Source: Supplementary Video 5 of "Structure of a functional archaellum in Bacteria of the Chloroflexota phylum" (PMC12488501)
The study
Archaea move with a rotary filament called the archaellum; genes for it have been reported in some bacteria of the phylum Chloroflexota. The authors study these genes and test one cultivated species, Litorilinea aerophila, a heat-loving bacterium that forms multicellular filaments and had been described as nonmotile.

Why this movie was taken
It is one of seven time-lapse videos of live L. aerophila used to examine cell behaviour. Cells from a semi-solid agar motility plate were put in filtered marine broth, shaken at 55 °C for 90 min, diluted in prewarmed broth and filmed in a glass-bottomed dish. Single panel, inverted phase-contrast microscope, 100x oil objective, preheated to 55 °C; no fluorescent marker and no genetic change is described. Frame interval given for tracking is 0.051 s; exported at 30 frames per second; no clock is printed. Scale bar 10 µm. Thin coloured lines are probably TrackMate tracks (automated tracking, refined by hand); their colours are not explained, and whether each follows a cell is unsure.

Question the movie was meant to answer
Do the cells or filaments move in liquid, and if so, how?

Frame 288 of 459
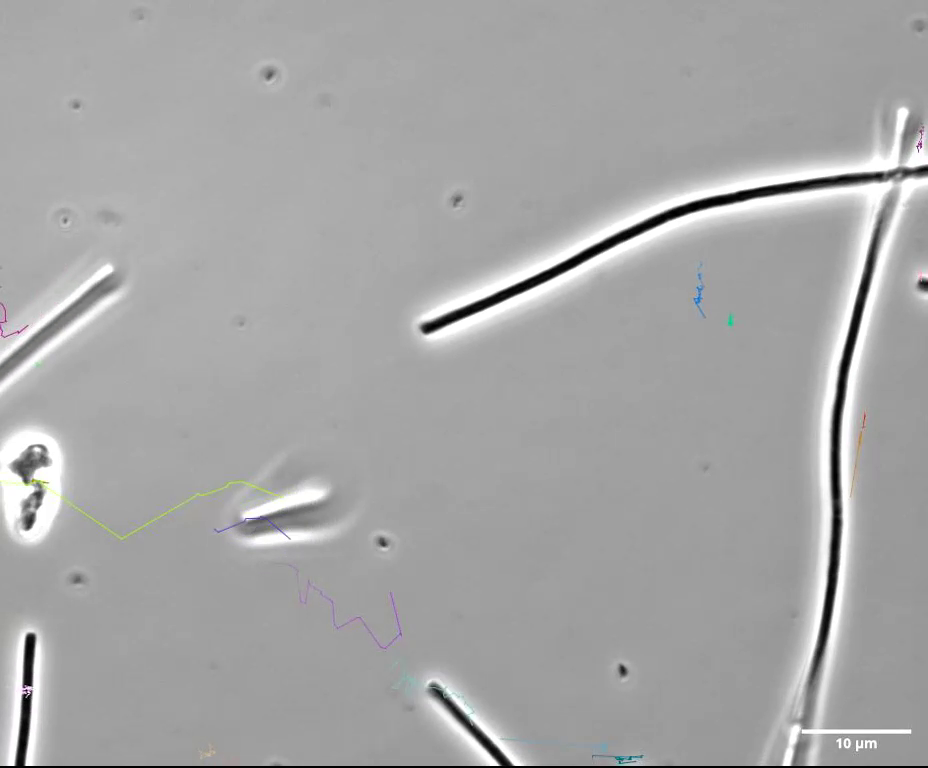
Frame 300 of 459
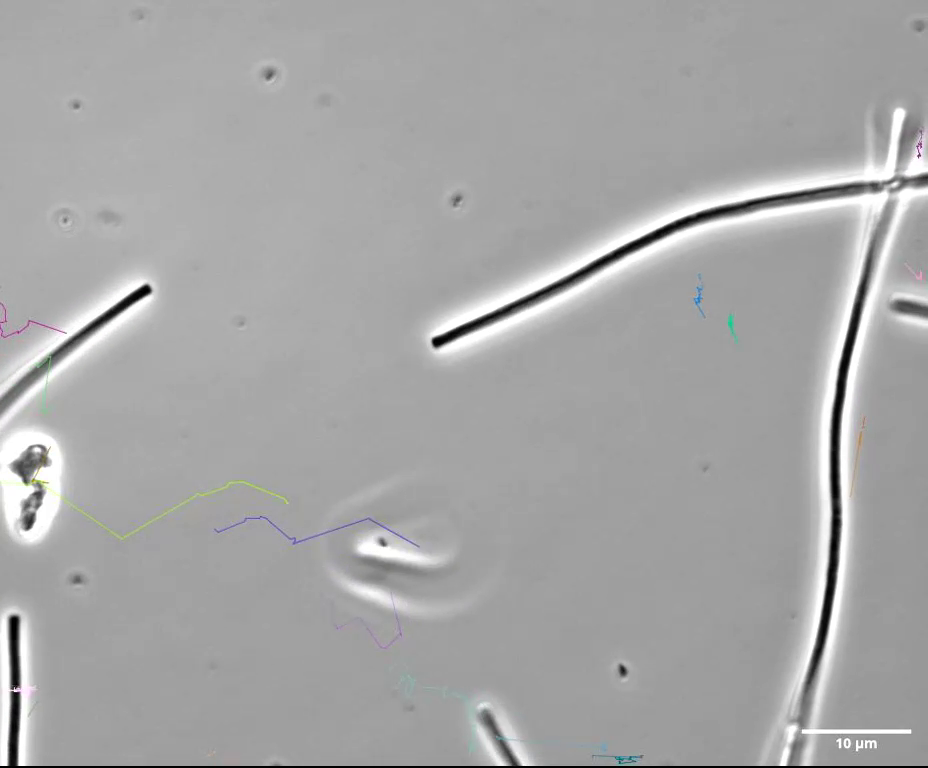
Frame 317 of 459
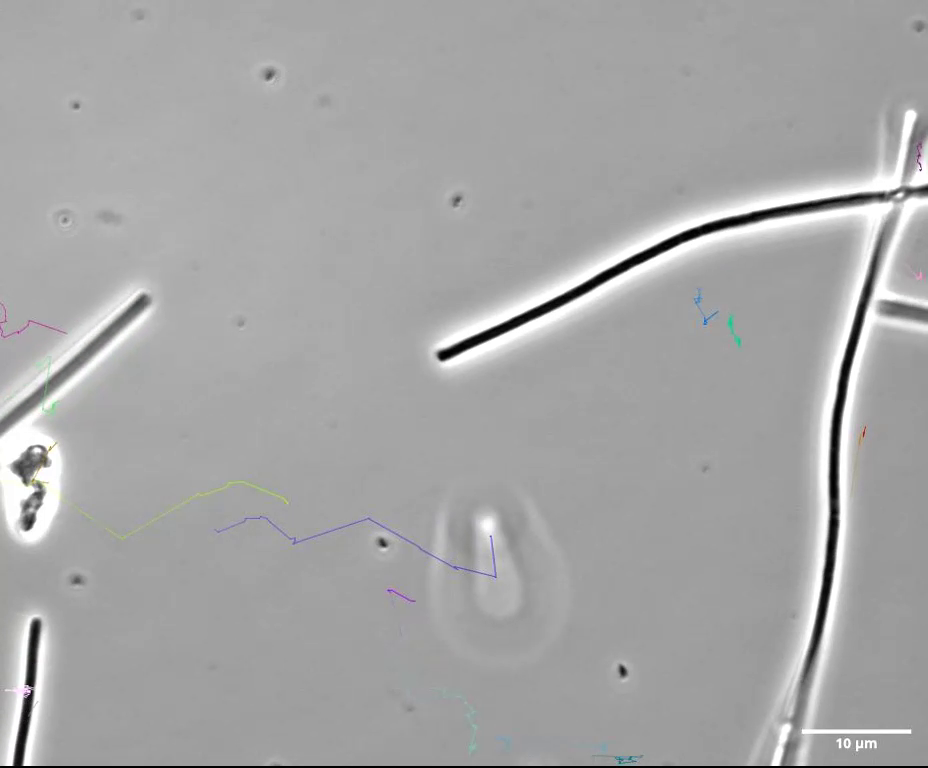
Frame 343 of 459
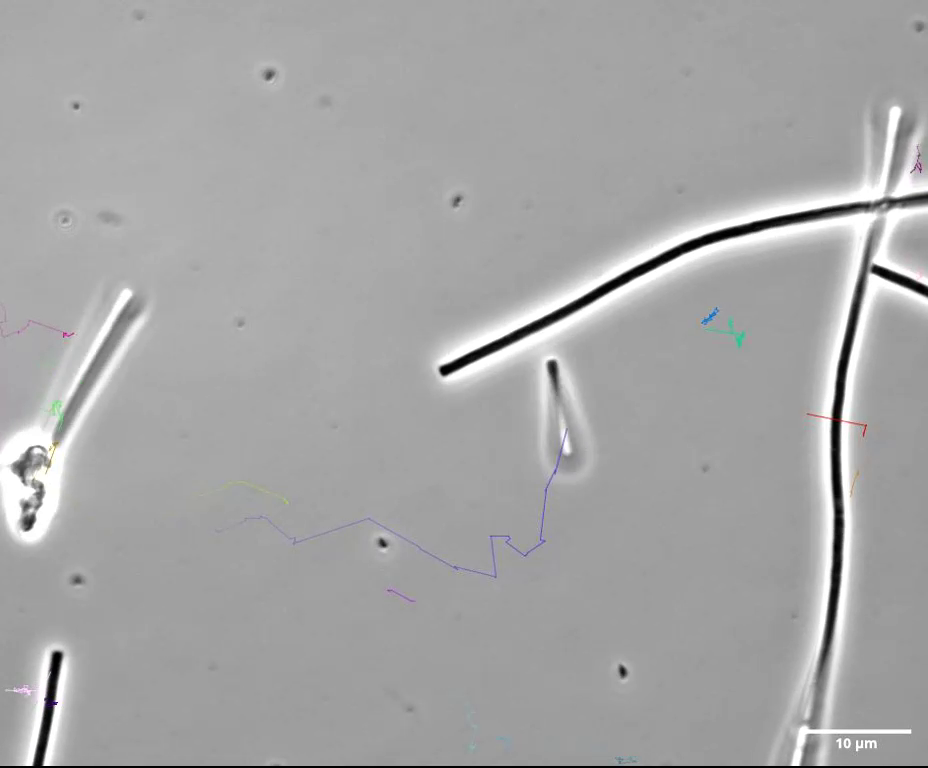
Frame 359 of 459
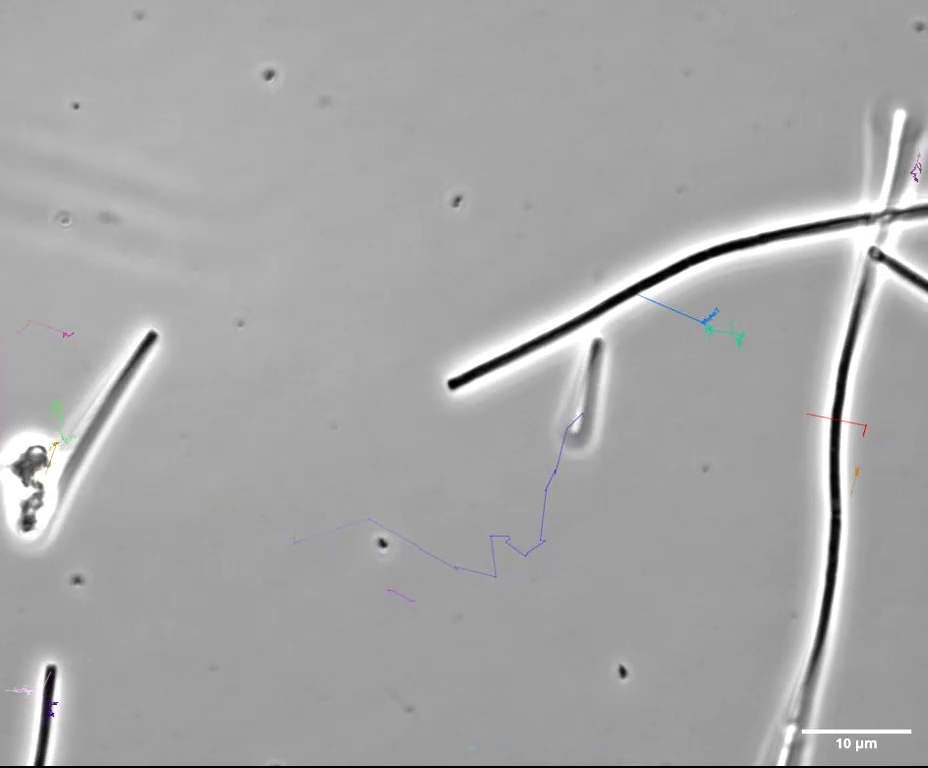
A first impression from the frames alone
Turn, stall and full reversal of a multicellular swimmer, with the return run against local drift. Seen: the chain turns about 70°, stalls, backs up, then runs about 12 µm with its former trailing end in front while the bent chain slides the opposite way. Speeds before and after reversal are similar. Established: archaeal motors can switch rotation direction, and archaea swim both ways. Inference: either the cells switch together or control passes from one end to the other. How joined cells would coordinate this is not explained by the background. The turn and stall occur while the chain is strongly defocused, so a height change accompanies the event.

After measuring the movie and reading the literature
Short bacterial chain turns, stalls, swims out backwards
In one event, a short chain of a heat-loving bacterium moves with one end first, turns by about 75-100 degrees while leaving the focal plane, stalls for under a second, and moves off with its other end in front; the paper already mentions occasional switching of direction in these videos.

Two tests this claim needs cannot be run: there is no tracer at the swimmer's height during the turn, and no filament is visible. So flow at that height and the motor cause remain untested.

What is seen is one event in one chain. The chain moves along its axis with its right end in front, at about 15 µm/s while in focus (frames 272-281). From about frame 294 it turns clockwise and its front end leaves focus; the turn is about 75° from frame 300 and about 100° from frame 294. Around frame 312 it stops advancing, backs up about 4 µm, hesitates while slipping sideways, and runs upward at about 15 µm/s with its old rear end in front. The ends do not swap.

Is it swimming? Neighbours in focus move about 1 to 5 µm/s, up to 8 by eye, and the bent chain slides the other way at only about 1 µm/s. Such drift cannot carry a rod 15 µm/s first one way and then the other. Three measurements count against a simple reading. Before frame 296 the chain also moves sideways a great deal. A strongly defocused filament moves down-right at roughly 34 µm/s (derived), close to the direction of the outbound defocused leg, so flow may have inflated that leg. Frame timing may be uneven. The in-focus run before the turn is the main argument against advection; I put reversal by self-propulsion at about 75%.

How it reversed is not shown. Archaella sit at chain poles in this species and archaeal motors can drive cells both ways, so one end switching, or one end overpowering the other, would suffice. Joint switching of all cells is possible, since channels link them, but is not required.

It did not repeat cleanly: 0 of 4 movies tested, with 4 of 28 moving tracks flagged but ambiguous. One event gives no rate.

The nearest paper is the source itself, which states that mainly shorter cells moved directionally with occasional switching, and that CheY is present but CheF absent. A later genome study found no chemosensory system in available Litorilinea drafts. Coordinated reversals of multicellular bacteria are known in magnetotactic colonies and gliding cyanobacteria. Only the detailed description of this single event is left as new. Fig. 4 was viewed and the supplement searched; neither returned a track or reversal plot.

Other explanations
1. Advection plus active swimming in one sense (about 18%): A-end always leads through the water, and faster flow higher up sweeps the chain B-first. For: fast down-right movement of a defocused filament in the direction of the outbound defocused leg; sideways motion before frame 296. Against: at frames 272-281 the chain is in focus and moves B-first at 15 µm/s, slightly upward in the image, unlike neighbours.
2. Wholly passive motion in an eddy or shear (about 5%). For: tilt, turning and defocus are expected of a rod in shear; the tracer test that would exclude it cannot be run. Against: legs of 15 µm/s in both senses of the body axis beside slow neighbours.
3. Focus or projection artefact, or swapped ends (about 2% together). Against: continuous in-plane turn, 15 µm net return, ends followed in every frame from 298 to 324 by view or tracker.
Motor switching versus alternating poles versus joint switching of all cells cannot be separated.

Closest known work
Nearest: PMC12488501 (opened), same movies: reports occasional switching of direction. Left as new: only the description of one event (turn, stall, opposite end leading, speeds on both legs).
PMC13319060 (opened in part): same species; septum channels between cells and polar archaella; no reversal passage returned.
PMC13747009 (opened in part): no chemosensory system found in available Litorilinea drafts; genome work only.
PMC2666748 (opened in part): Halobacterium cells swim both ways, 10-25% reverse in 4 s; single cells, with archaeal switch proteins.
PMC11480751 (opened in part): multicellular magnetotactic bacteria reverse abruptly with a turnaround pause; different body and motor.
PMC12286601 (opened in part): coordinated reversals of gliding cyanobacterial filaments on surfaces, about 1 µm/s.
PMC7332011 (abstract only): Campylobacter coordinates opposed polar flagella.

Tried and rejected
Two centroid trackers locked on debris, track lines and halos; replaced by body-core tracking. The first all-movie detector missed the known event and stopped early. The mean speed printed for the fast defocused filament is rejected because early matches scored down to 0.53; only frames 375-387 are used. TrackMate lines were not used as data. The 3 slow Video 6 tracks and 1 Video 7 track are not counted as repeats. A further search gave nothing closer. Not run: same-height tracer test (no tracer exists), relative-motion tracking in Video 2, any test on Video 3.

